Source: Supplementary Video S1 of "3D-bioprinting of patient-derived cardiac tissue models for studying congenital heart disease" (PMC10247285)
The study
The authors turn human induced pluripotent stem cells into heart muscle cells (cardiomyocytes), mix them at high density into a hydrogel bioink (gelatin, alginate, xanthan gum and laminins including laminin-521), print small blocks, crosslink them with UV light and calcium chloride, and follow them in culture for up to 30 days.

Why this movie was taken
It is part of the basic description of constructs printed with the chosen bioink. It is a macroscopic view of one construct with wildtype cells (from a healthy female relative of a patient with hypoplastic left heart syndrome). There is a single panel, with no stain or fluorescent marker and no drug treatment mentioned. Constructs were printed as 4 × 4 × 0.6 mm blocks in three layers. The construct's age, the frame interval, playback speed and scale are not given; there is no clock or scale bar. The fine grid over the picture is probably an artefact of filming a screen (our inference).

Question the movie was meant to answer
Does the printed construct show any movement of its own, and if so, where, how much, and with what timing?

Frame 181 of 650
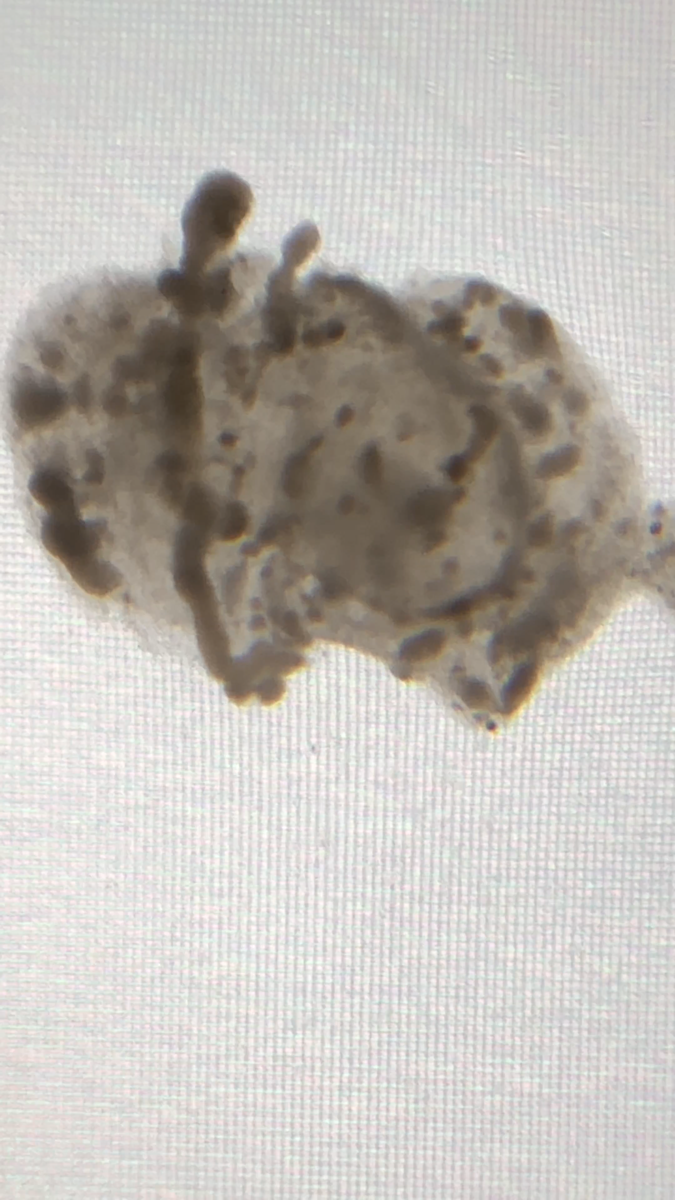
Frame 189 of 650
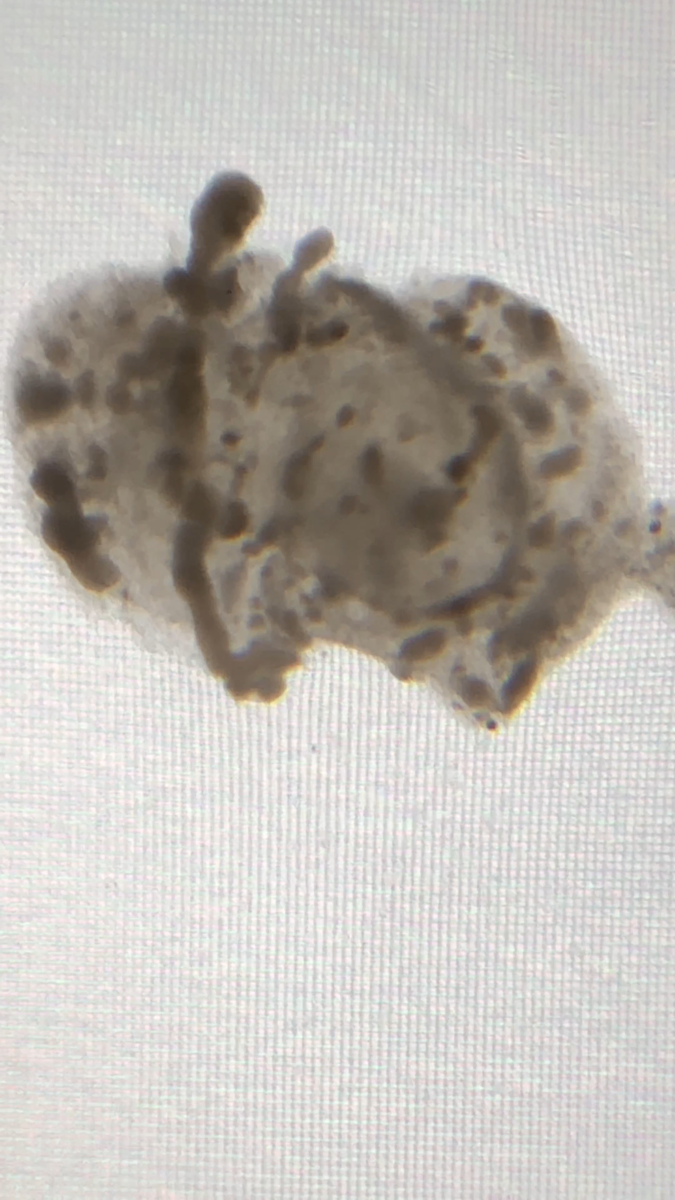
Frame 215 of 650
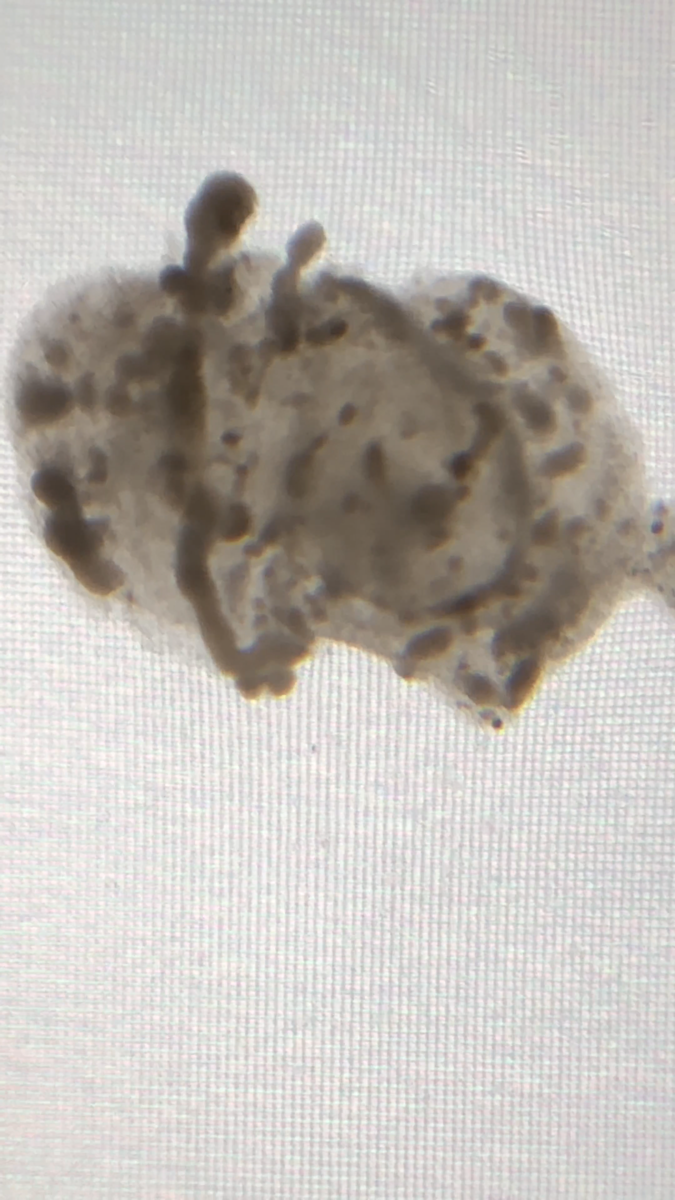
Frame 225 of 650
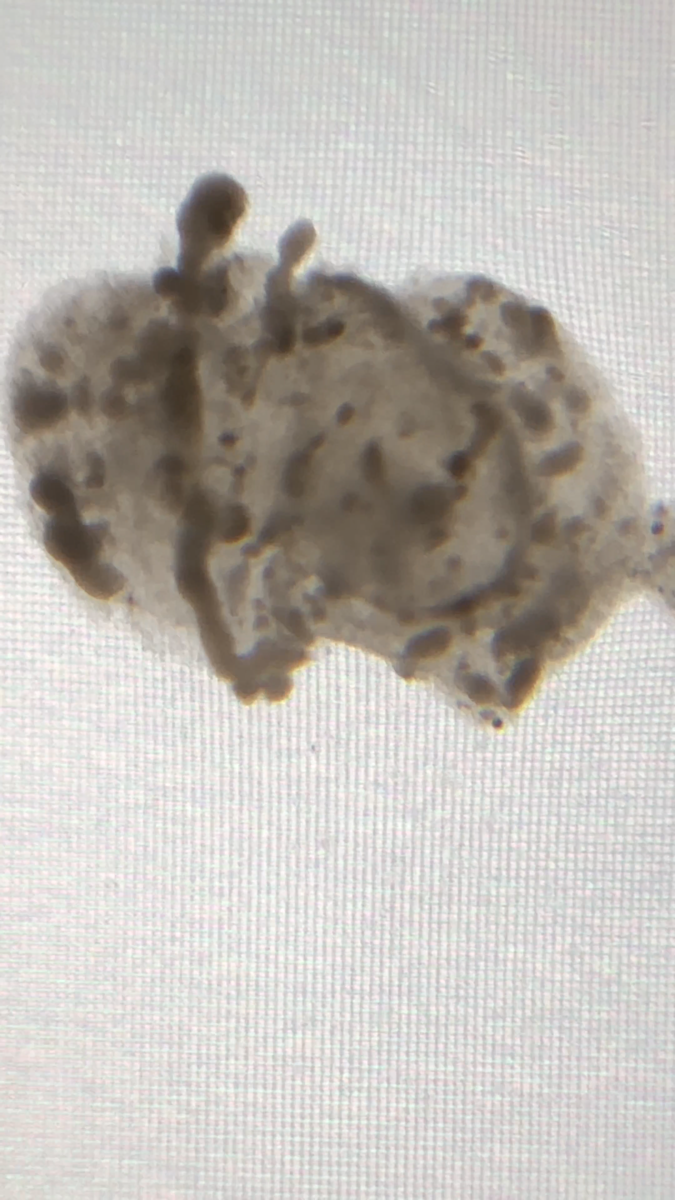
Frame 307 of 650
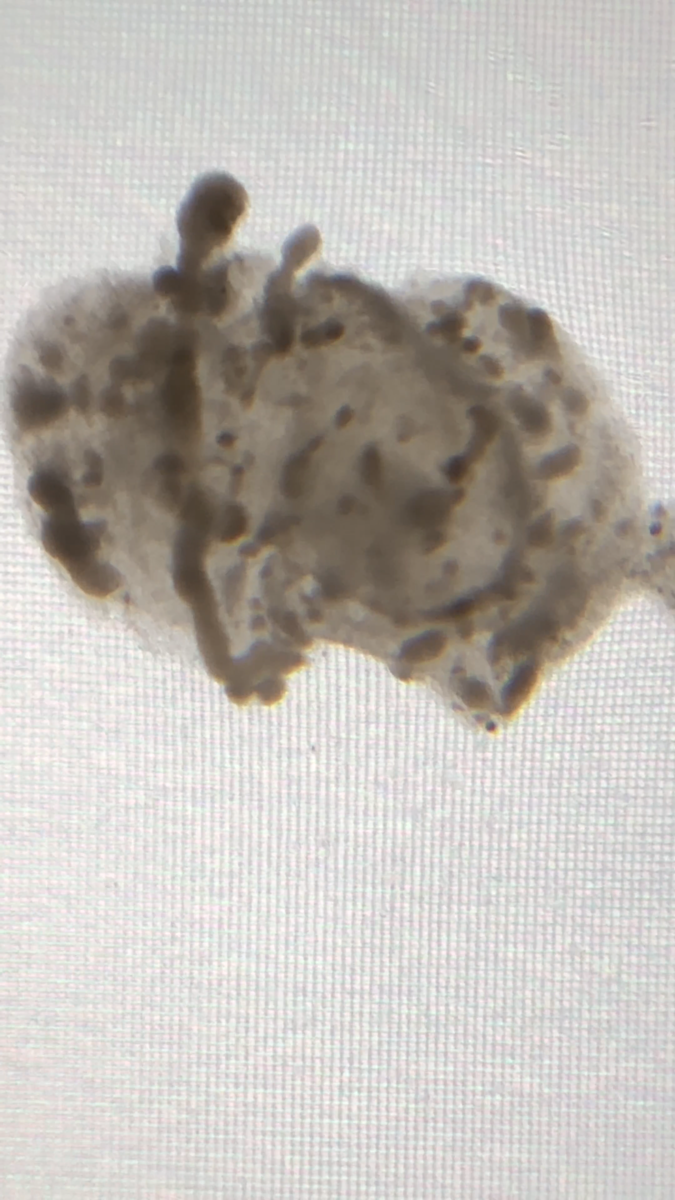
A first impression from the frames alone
The opposite margin's two shortest cycles end in beats that start around knob peak or recoil. Seen: the margin's peaks are separated by about 101, 88, 112, 94, 100 and 75 frames. The two short cycles (88 and 75) are the ones in which a knob contraction falls between two margin beats and the next margin movement begins near the knobs' peak or early recoil (from about frame 195, and before frame 583). Established: stretch can depolarize cardiomyocytes through mechanosensitive channels, and weakly coupled pacemakers can advance each other by electrotonic current. Inference: knob contraction may stretch or depolarize the margin and bring its next beat forward, so the two regions may interact through the gel without beating together. Two cases are few, and construct pivot during knob recoil could shift the apparent margin peak.

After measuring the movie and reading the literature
One beating region's early beats follow a neighbour's
In one printed piece of heart tissue with at least three separate beating rhythms, the two shortest of six cycles in one region were the two in which a neighbouring region contracted mid-cycle, but two cycles are too few to tell influence from coincidence.

The first reader's timing is there; the causal reading is not established. Allowing for choice of phase window, about 14% of random alignments of the knob beats match as well, and 18% if the tip would also have counted. The decisive tests, many more beats and removal of the knob, cannot be run on this recording.

The construct does not beat as one. Optical flow and local strain separate at least three rhythms: the upper knobs (five beats), the lower-right margin and core (seven), and the extreme lower-right tip, which the first reader did not list and which shortens at about frames 62, 203, 336 and 493. The paper cites this movie for uniform contraction and reports no separate rhythms.

Margin half-rises are 99.1, 84.9, 113.4, 97.7, 98.9 and 76.0 frames apart, in agreement across strain and five displacement sites. The two short cycles are the two of six in which the knob contracts mid-cycle (phases 0.66 and 0.34); knob beats at 0.11 and 0.13 go with ordinary cycles. The first early beat starts at knob peak, the second only when the knob has fallen to 27% of peak.

Is it motion artefact? Knob crosstalk added to a perfectly regular margin makes these beats early by 2.3 frames at most, not 14 and 23. The 76-frame cycle survives every positive crosstalk gain tried. The 85-frame cycle is softer: 87-89 with fitted positive gains, 91-95 with larger assumed ones.

Against influence: two events; delays of 19 and 43 frames; knob and tip intervals vary about as much by themselves (CV 13% and 9%, margin 14%); and the long cycle after the first early beat returns to the old grid, which simple phase resetting would not predict. The first early beat also coincides with a tip beat to within half a frame, though two other tip beats in mid or late cycle changed nothing and none preceded the second early beat.

For influence: the pattern has the form expected of weakly coupled pacemakers. Separate human cardiac spheroids synchronise through a mechanical link, and optogenetic stimuli shorten iPSC-cardiomyocyte cycles only after phase 0.38-0.71, a range our 0.34 event narrowly misses.

I put coincidence at about 0.55, knob modulation at 0.3, tip or hidden site 0.1, artefact 0.05. Separate rhythms and two short cycles are seen; cause, direction and mechanism are untested, and the claim covers one construct. The second movie beats as one region and cannot test it.

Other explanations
1. Coincidence (about 0.55) and 2. knob modulation (about 0.3): see best explanation.
3. Tip or a hidden site triggers the early beat, about 0.1. For: tip and margin beat 3 start within 0.4 frame (202.7 and 202.3; chance for any of 4 tip beats about 0.04). Against: no tip beat precedes margin beat 7; tip beats at margin phase 0.44 and 0.81 sit in ordinary cycles of 99.1 and 98.9; no tested window matches the tip to the short cycles.
4. Artefact of knob-driven pivot or uneven frames, about 0.05. For: subtracting crosstalk at gain 0.05-0.083 would stretch the first short cycle to 91-95, and one single-event template moves beat 3 by 4 frames. Against: fitted positive gains are 0.017 and 0.029; crosstalk added to a simulated regular margin pulls beat 3 early by at most 2.0 frames and beat 7 by at most 2.3, against 14 and 23 observed; the 76-frame cycle survives every positive gain. A frame cut would also shorten the knob cycle, yet the knob cycle spanning the first short cycle is its longest (151.9).
5. Stretch at knob peak fires the next margin beat at once (strongest form of the first reader's idea): not supported, 1 of 2 early beats starts at knob peak, the other late in recoil.

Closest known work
Nearest: PMC8313529 (opened at passages). Two human iPSC cardiac spheroids with different rates, not touching, synchronise once coupled through a compressing probe, with irregular spells. Same: interaction of separate human cardiac foci. Differs: imposed link and outright synchrony. Left as new, if real: single-beat advances between unsynchronised foci inside one printed gel construct.
PMC12900431 (opened at passages): phase-response curves of hiPSC-CM spheroids; early stimuli do nothing or prolong, later ones shorten, with the discontinuity at phase 0.38-0.71; used for modulated parasystole. Same: phase-dependent advance. Differs: optogenetic stimuli; our 0.34 event falls just below their range, which counts against a direct match.
PMC5797104 (opened at passages): theory, citing Nitsan et al. on pacing cardiac cells through a gel over about 100 um. Same: possible mechanical route. Differs: single neonatal cells.
PMC9541716 (opened at passages): stretch and release both transiently raise beat rate in murine cultures; streptomycin does not block the response. Differs: imposed stretch, 2D.
PMC10528042 (opened at passages): iPSC-CM fibres described as synchronised; no beat-timing interaction in the passages read.
PMC5583397 (abstract only): optical flow separates contractile centres from passive motion.

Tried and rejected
ICA: the 3-component version gave a margin component at about the same seven times; 4 and 5 components did not separate cleanly. Divergence maps were too noisy at edges to locate the margin's contraction site.
Crosstalk fits: 0.017 (frames 171-191), 0.029 (60-100) and -0.083 (531-575); the last two overlap tip contraction and margin relaxation, so none is clean; all were carried through in a check.
Full compensation as evidence of a protected pacemaker: demoted, because the only non-trivial pair of intervals summing to two regular cycles is the pair that suggested it.
Phase-window choice: tested and found to weaken the match (0.14 after allowing for it).
Reverse influence: knob intervals 151.9, 129.7, 111.7, 121.1 with margin beats 86, 19, 3 and 101, and 88 frames after the knob show no consistent pattern (two similar offsets, 86 and 88, go with 152 and 121).
All ten literature searches used; none of the titles and openings returned described such an interaction within a printed construct.

